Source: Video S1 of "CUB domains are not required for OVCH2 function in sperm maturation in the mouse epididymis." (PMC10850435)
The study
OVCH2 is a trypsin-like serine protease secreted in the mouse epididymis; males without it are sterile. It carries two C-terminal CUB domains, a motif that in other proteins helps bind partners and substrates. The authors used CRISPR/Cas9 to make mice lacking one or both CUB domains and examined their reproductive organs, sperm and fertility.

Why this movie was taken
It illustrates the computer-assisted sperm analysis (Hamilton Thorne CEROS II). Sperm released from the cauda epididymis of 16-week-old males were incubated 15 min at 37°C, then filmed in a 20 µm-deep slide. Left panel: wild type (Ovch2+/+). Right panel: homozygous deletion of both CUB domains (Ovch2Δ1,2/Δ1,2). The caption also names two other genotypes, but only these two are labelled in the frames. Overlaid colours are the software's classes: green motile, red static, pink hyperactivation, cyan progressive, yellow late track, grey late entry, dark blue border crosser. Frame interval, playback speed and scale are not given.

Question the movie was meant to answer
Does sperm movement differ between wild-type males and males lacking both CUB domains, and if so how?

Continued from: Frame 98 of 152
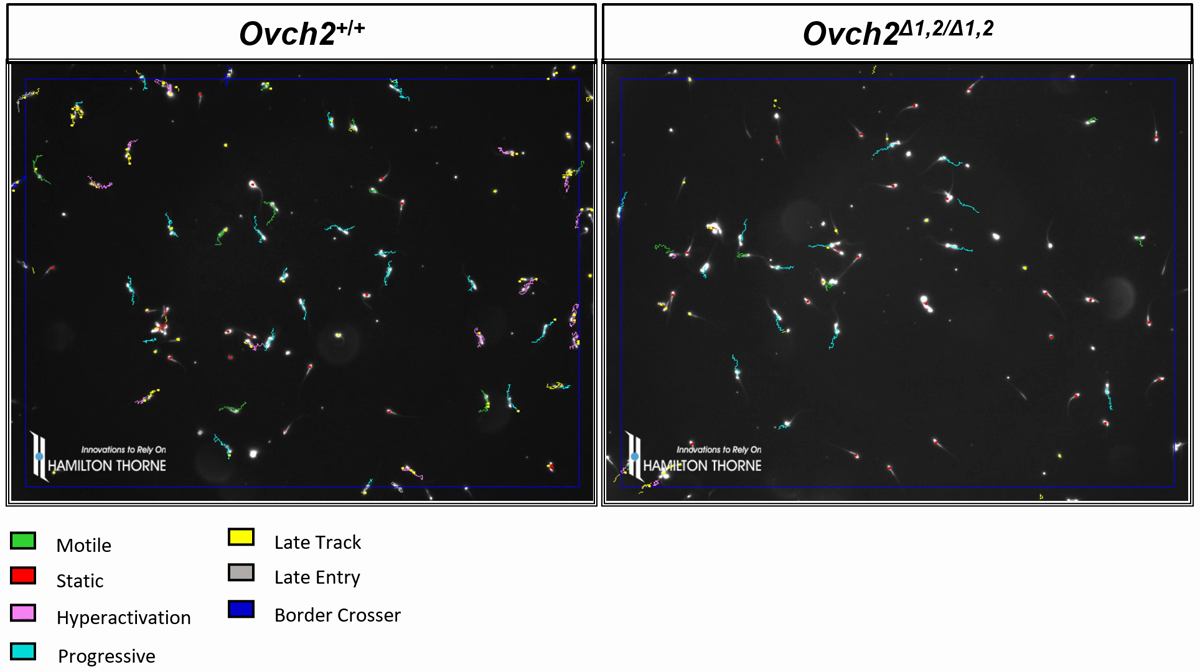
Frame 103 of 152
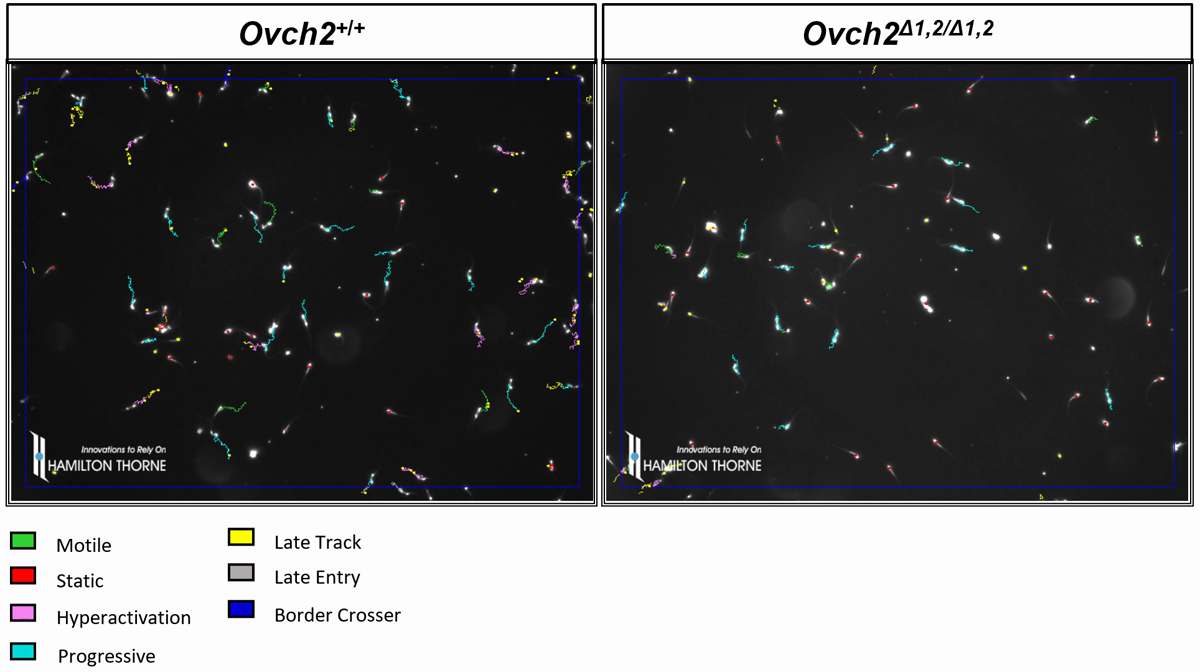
Sperm lacking both CUB domains now swim clearly: several progressive cells in the upper and middle parts of the field advance along their drawn paths, head leading, by up to about a head length. Their axonemes therefore have working dynein and ATP, and net forward thrust does not require the CUB domains. The earlier stillness was a paused image and not paralysis. Isolated static mutant cells keep their places, several with extended tails, as expected of dead, stuck or quiescent sperm. A bright mutant clump at the left of the group, partly classed as static, changes shape continually, probably because attached sperm are beating, as in the wild-type clump.

Wild-type sperm swim on in small steps, then nearly all motile cells return at once to the start of their paths, the regular loop restart.

Speed still cannot be compared fairly, because the two recordings may be replayed at different rates. If fertility fails in these males, a later step such as passing the uterotubal junction remains possible, but it is untested here.

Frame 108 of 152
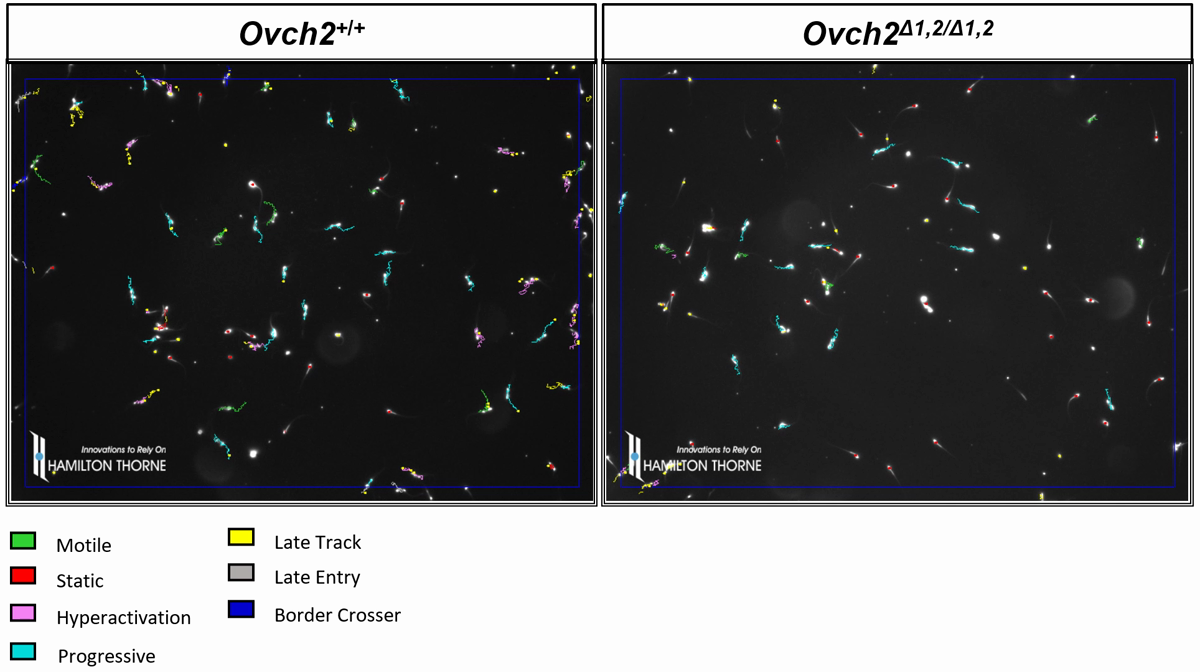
Sperm of both genotypes are now swimming at the same time, each pushed head-first by a flagellum whose axoneme is doing continuous work. Several progressive mutant cells gain roughly half to one head length in small steps, including one in the upper middle of their field that descends along its zigzag path. Without both CUB domains, then, the beat still yields sustained forward thrust and the side-to-side head swing. Wild-type progressive cells, newly restarted, advance by a similar or slightly greater amount. Static cells in both samples gain no ground.

The similar steps are not a speed measurement, since playback rates may differ. If both recordings lasted equally long, whole-path length would be fairer, and many mutant progressive paths are comparable to or somewhat shorter than wild-type ones. What still separates these two fields is composition: few tangled hyperactivated tracks among mutants. That could mean a smaller vigorous fraction, through delayed calcium or cAMP signalling, or simply variation between fields and sperm preparations.

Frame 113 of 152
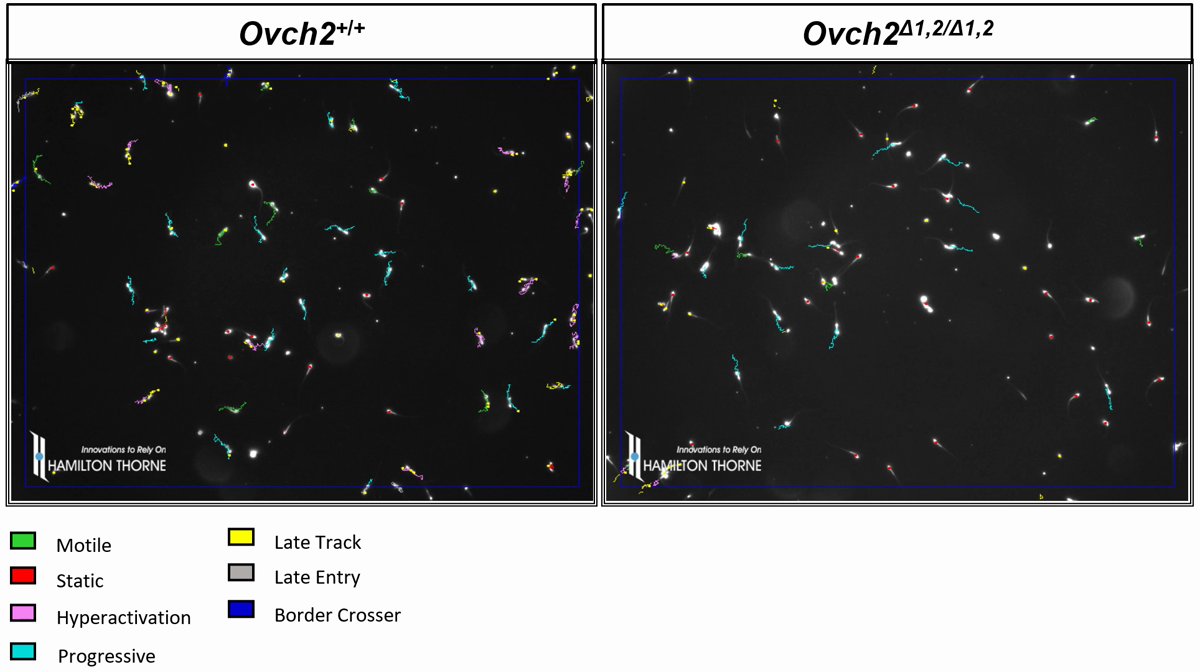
Sperm lacking both CUB domains finish their short recording with small forward steps, several progressive cells reaching the far ends of their paths, so their axonemes were still producing thrust at its end. In the last frame nearly all the motile mutants appear together at the opposite ends of their paths while static cells stay put. The recording has restarted; this is not a reversal or a burst of speed.

The restart shows their direction: several progressive mutants now have the path ahead of the head and the flagellum trailing, as in wild type. Head-first swimming therefore does not require the CUB domains. Wild-type progressive sperm keep swimming, most gaining about a head length.

Each mutant path now reads as the distance covered in one pass, which supports comparing path lengths if both recordings lasted equally long. Replays will add no new cells, so the scarcity of hyperactivated mutants still rests on this one field.

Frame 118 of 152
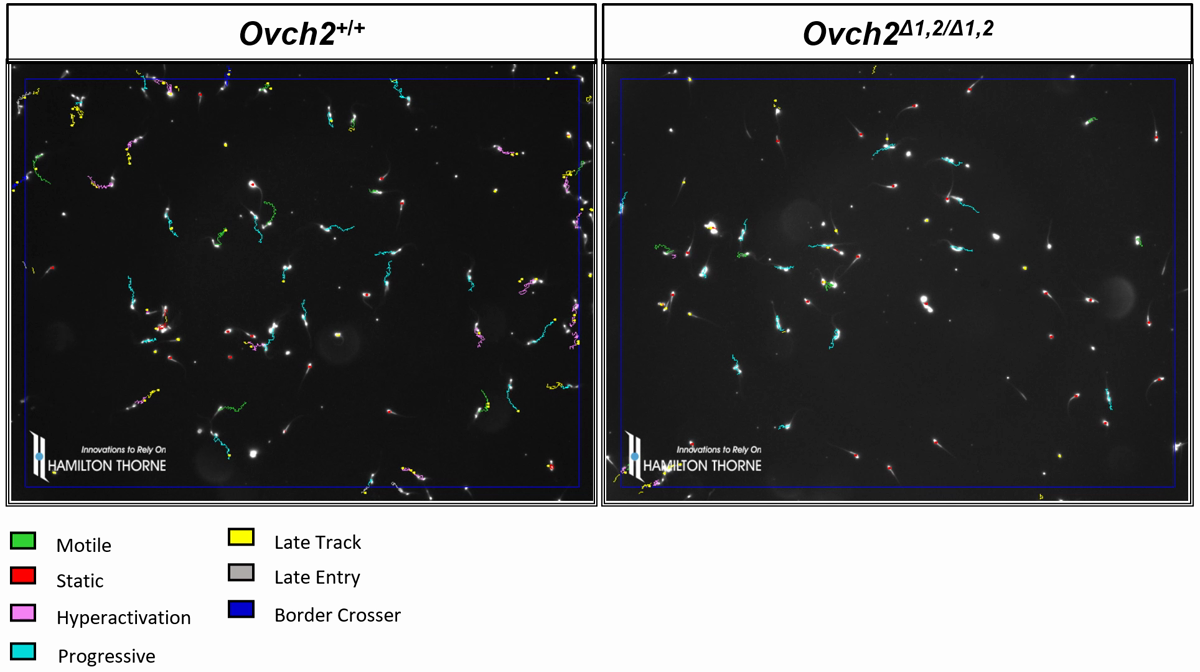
Sperm lacking both CUB domains begin their recording again and swim by small steps. Progressive cells in the upper and middle parts of the field edge along the paths ahead of their heads, typically by about two thirds of a head length, while isolated static cells stay in place. The axoneme therefore again generates head-first thrust without the CUB domains.

Wild-type sperm finish their pass with similarly modest steps; then nearly all motile cells return together to the start of their paths, the regular restart. The mutants' first visible pass lasted about as many frames as a wild-type loop, so the two are probably replayed at similar rates. That makes path length a somewhat fairer guide to speed, although recording length is still unstated.

On that reading, progressive mutants are not grossly slow. Any defect in these fields would lie more in how many cells swim or beat vigorously, perhaps through sperm survival or calcium signalling. Replayed cells cannot test that, nor can they test fertilising ability.

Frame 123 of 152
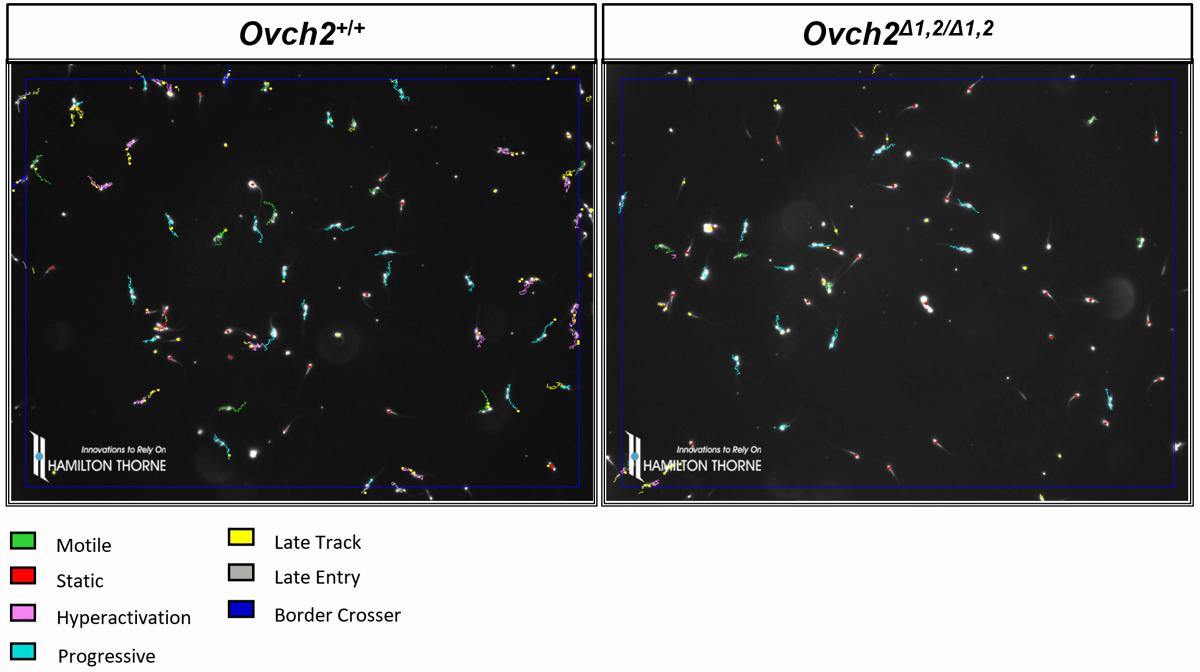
Sperm of both genotypes keep swimming under their own power through the replay, with no restart and no visible change in motility type. Among those lacking both CUB domains, several progressive cells gain about half to one head length, and neighbours go different ways: two climb their paths, one descends, and another moves sideways. Wild-type cells likewise advance in differing directions. Flow in the chamber would carry neighbours together, and the static cells beside them stay put, so flagellar thrust must drive this movement.

The mutants' steady progress again shows that the axoneme works without these domains. It does not show whether the shortened protease is still secreted or active: either its catalytic part suffices for swimming, or swimming does not need OVCH2 at all. In other mouse work, the clearest defects after OVCH2 loss are in ADAM3 processing and passage through the uterotubal junction, favouring the second idea. These replayed cells cannot decide it.

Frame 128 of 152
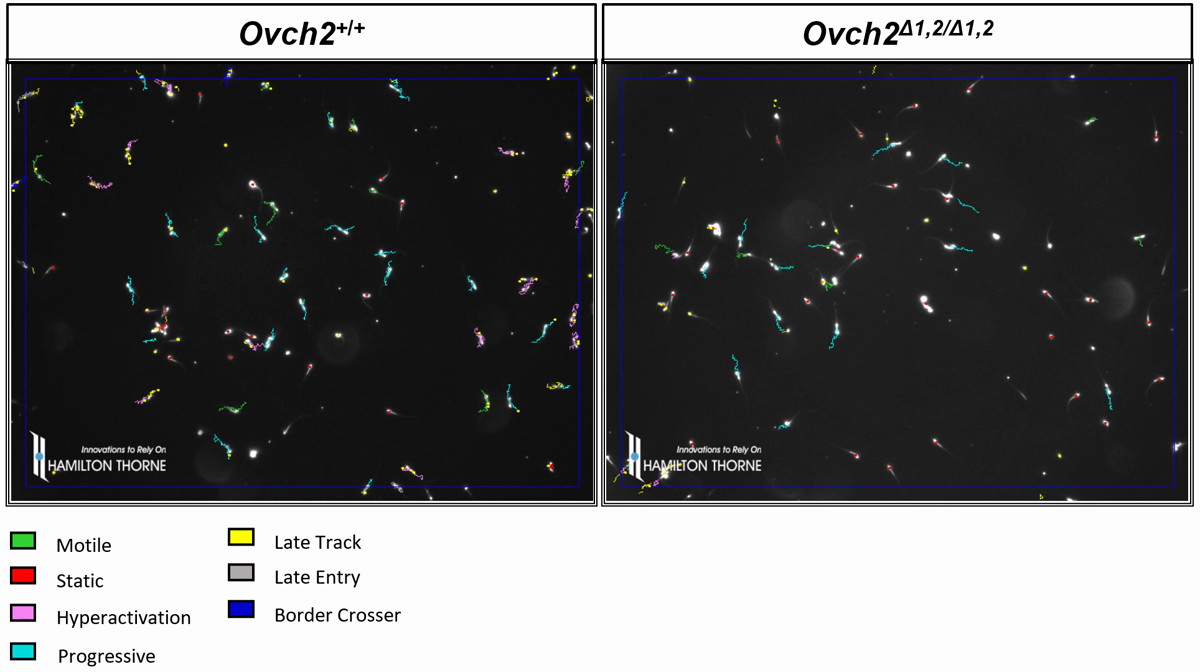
Sperm lacking both CUB domains finish another pass still swimming: several progressive cells make small head-first gains, and the lowest of a central group climbs to the upper end of its path. In the last frame nearly all motile mutants return together to the starts of their paths, flagella trailing, which is the replay restarting and not a reversal. Wild-type sperm keep swimming in small steps, with no restart.

The mutant loop now spans 15 frames, the same as the wild-type one. This strengthens path length as a guide to speed, provided both were recorded for the same time, and still argues against grossly slow progressive mutants.

One progressive mutant starts its path right beside a static cell and swims away from it. The local medium therefore supports beating, so the static neighbour is probably limited by its own viability, ATP supply or attachment to the glass. Nothing here ties that to the missing domains, since wild-type static cells also sit among swimmers.

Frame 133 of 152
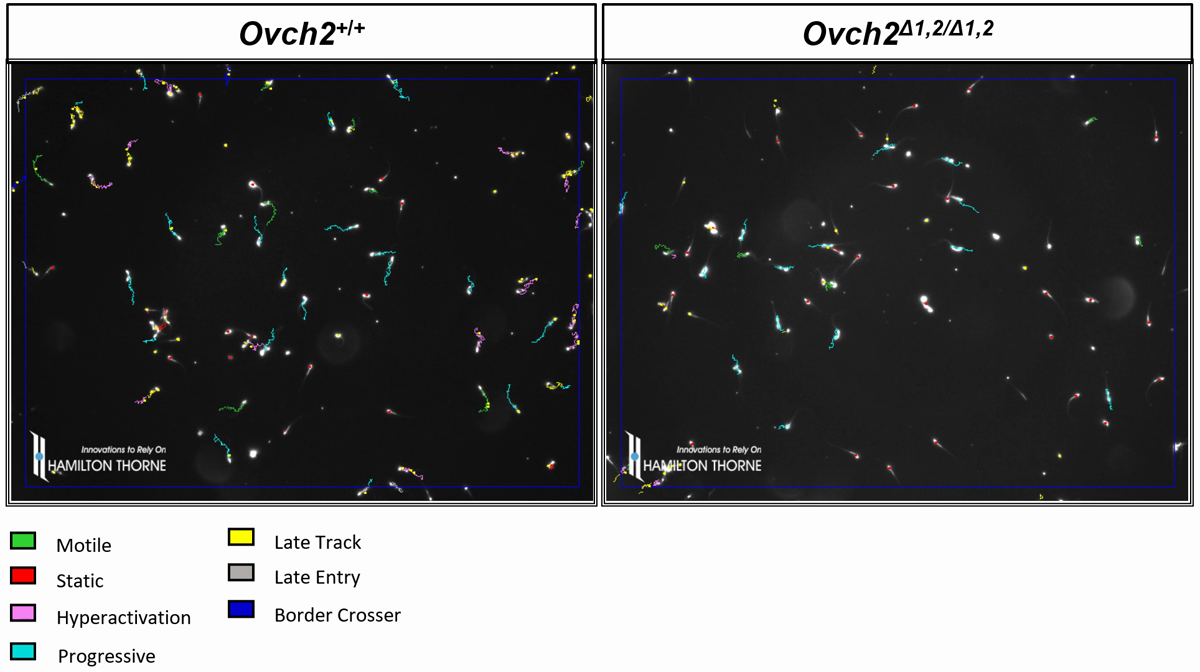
Both genotypes keep swimming, with axonemes generating steady head-first thrust. Near the middle of the wild-type field, several progressive cells gain up to about a head length and reach the far ends of their paths, and the motile cell on the arc completes its curve in the same direction. Sperm lacking both CUB domains, early in their own pass, gain about half to one head length; the lowest of the central group climbs its path with its flagellum trailing. Static cells in both fields gain no ground.

No wild-type restart is evident by this frame, so their loop may run slightly longer than the 15 frames I gave.

Comparable swimming among progressive mutants would not predict normal fertility. In other mouse work, sperm lacking ADAM3 swim well in vitro yet fail to pass the uterotubal junction. If CUB domains help OVCH2 support ADAM3 processing, their loss could leave the beat largely intact, but this movie does not test that step.

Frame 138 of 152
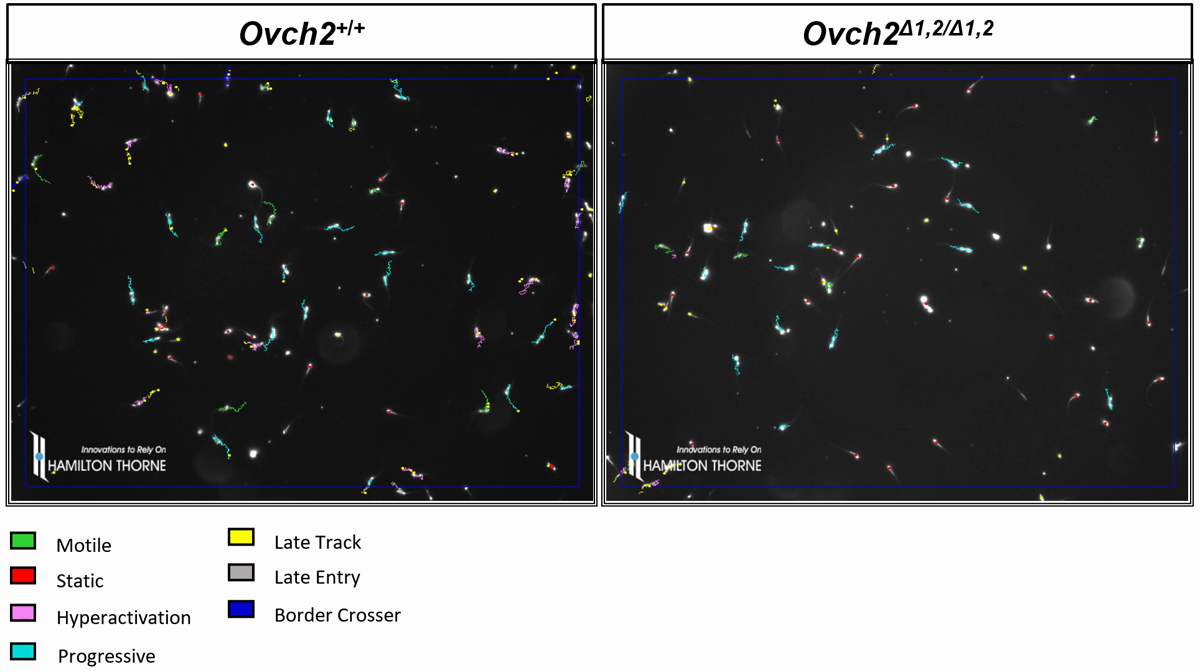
Sperm of both genotypes keep generating flagellar thrust. The wild-type recording restarts first, so its motile cells return together to the beginnings of their paths before making small head-first gains. Mutant progressive cells have no restart and mostly gain about a head length, so the beat again works without the CUB domains, while isolated static cells in both fields stay put.

Near the upper left of the wild-type field, a hyperactivated sperm returns to the hyperactivated end of its path, with the late track lying ahead. This again fits one cell followed as two fragments. Together the fragments show it making net progress, whereas in other work full hyperactivation in thin medium often gives tight whirling. It may therefore be in vigorous or transitional motility, perhaps as calcium begins to rise, which is unmeasured here.

The scarcity of such tracks among mutants should thus be read cautiously as fewer vigorous beaters in this one field, not as proven failure of hyperactivation.

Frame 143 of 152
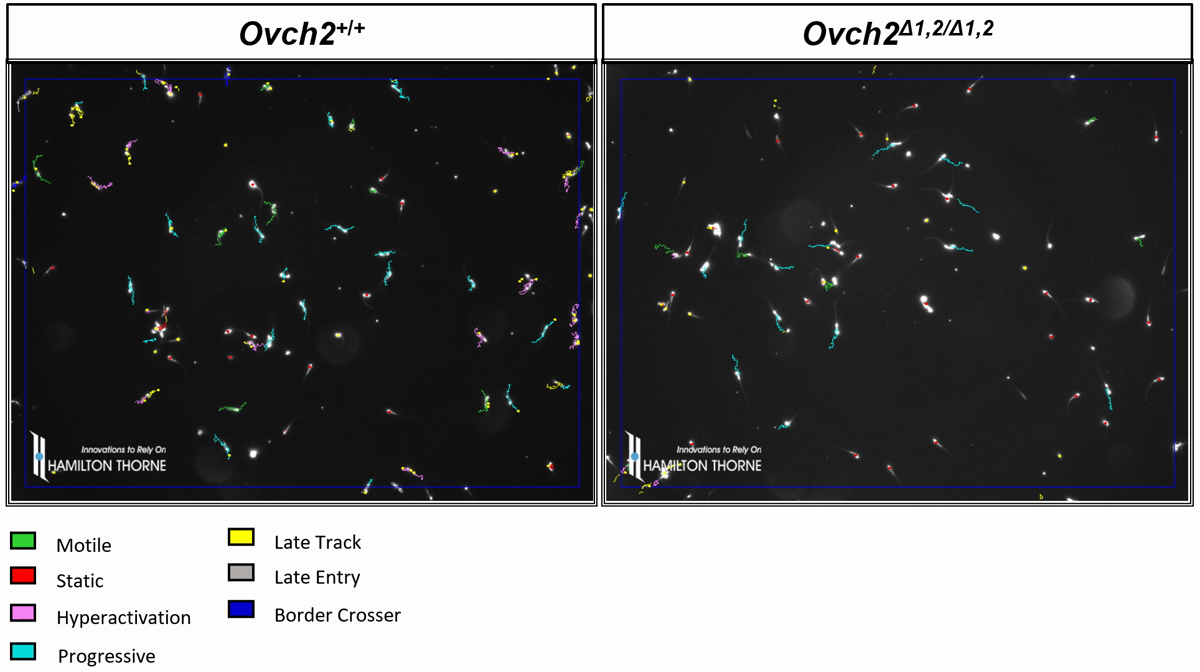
Sperm lacking both CUB domains reach the end of another pass still swimming. Several progressive cells keep making head-first gains, one descending its path while others swim sideways, so dynein is still bending their axonemes. In the last frame nearly all motile mutants return together to the starts of their paths while static cells stay put, which is the replay restarting. Wild-type sperm make similar gains throughout, with no restart.

Three mutant track fragments are classed as hyperactivated: two at the lower left edge of the field, where the cells are now out on adjoining late tracks, and a short one at the left of the main group that adjoins a merely motile track. Wild type has about fifteen such fragments. These mutant sperm can therefore probably beat vigorously enough to enter that class without the CUB domains, so any difference here would be in how many do so. A lower fraction could reflect slower cAMP or calcium signalling, poorer survival or sampling. The same replayed cells cannot separate these causes.

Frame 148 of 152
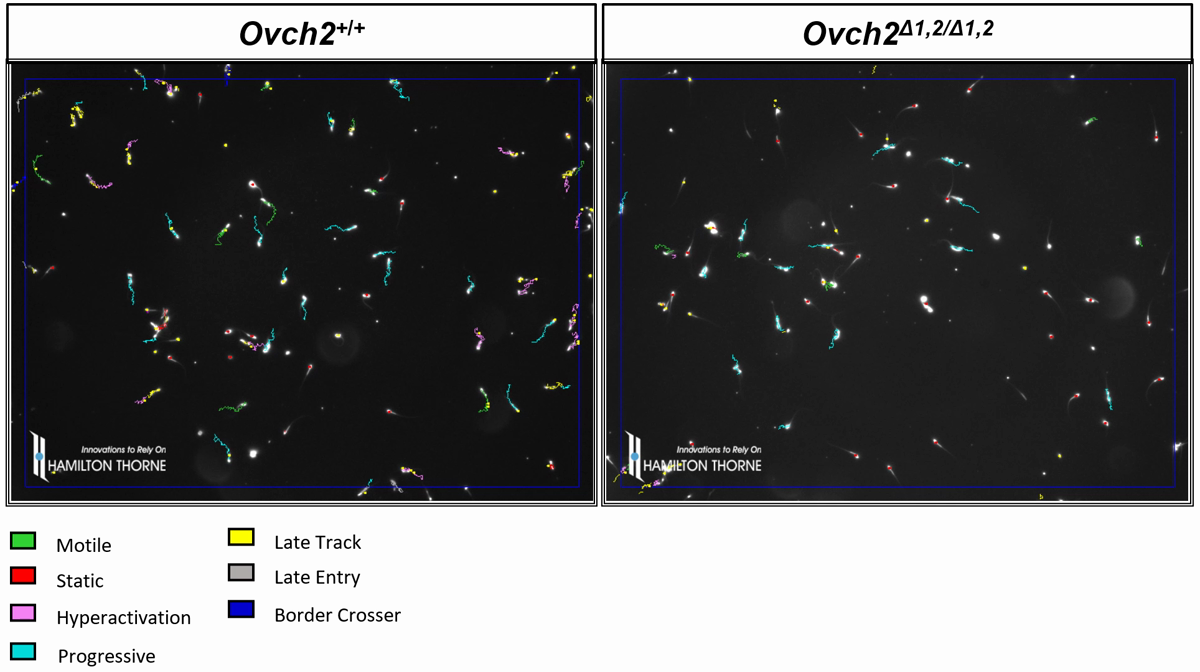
Sperm lacking both CUB domains start another pass of the same recording, and flagellar thrust again carries them head-first. Over five small steps several progressive cells gain roughly half to one head length. The lowest of them climbs its path while a central neighbour descends, so these axonemes are driving cells independently. Near the left of the group, one sperm starts on a short hyperactivated fragment and moves on into a curled path classed as merely motile. One cell thus carries two classes within a fraction of a pass, so the label probably reflects where the software split a wide, swinging path, not a change of physiology. Isolated static mutant cells stay put. Wild-type sperm continue with similar gains and no restart.

Overall, flagellar beating and progressive swimming persist without the CUB domains. Fewer vigorous tracks and more static cells remain possible differences in this field, but they need counts from many fields and males. Hyperactivation often develops further after 15 min, so a later deficit, like any fertility effect, would be missed here.

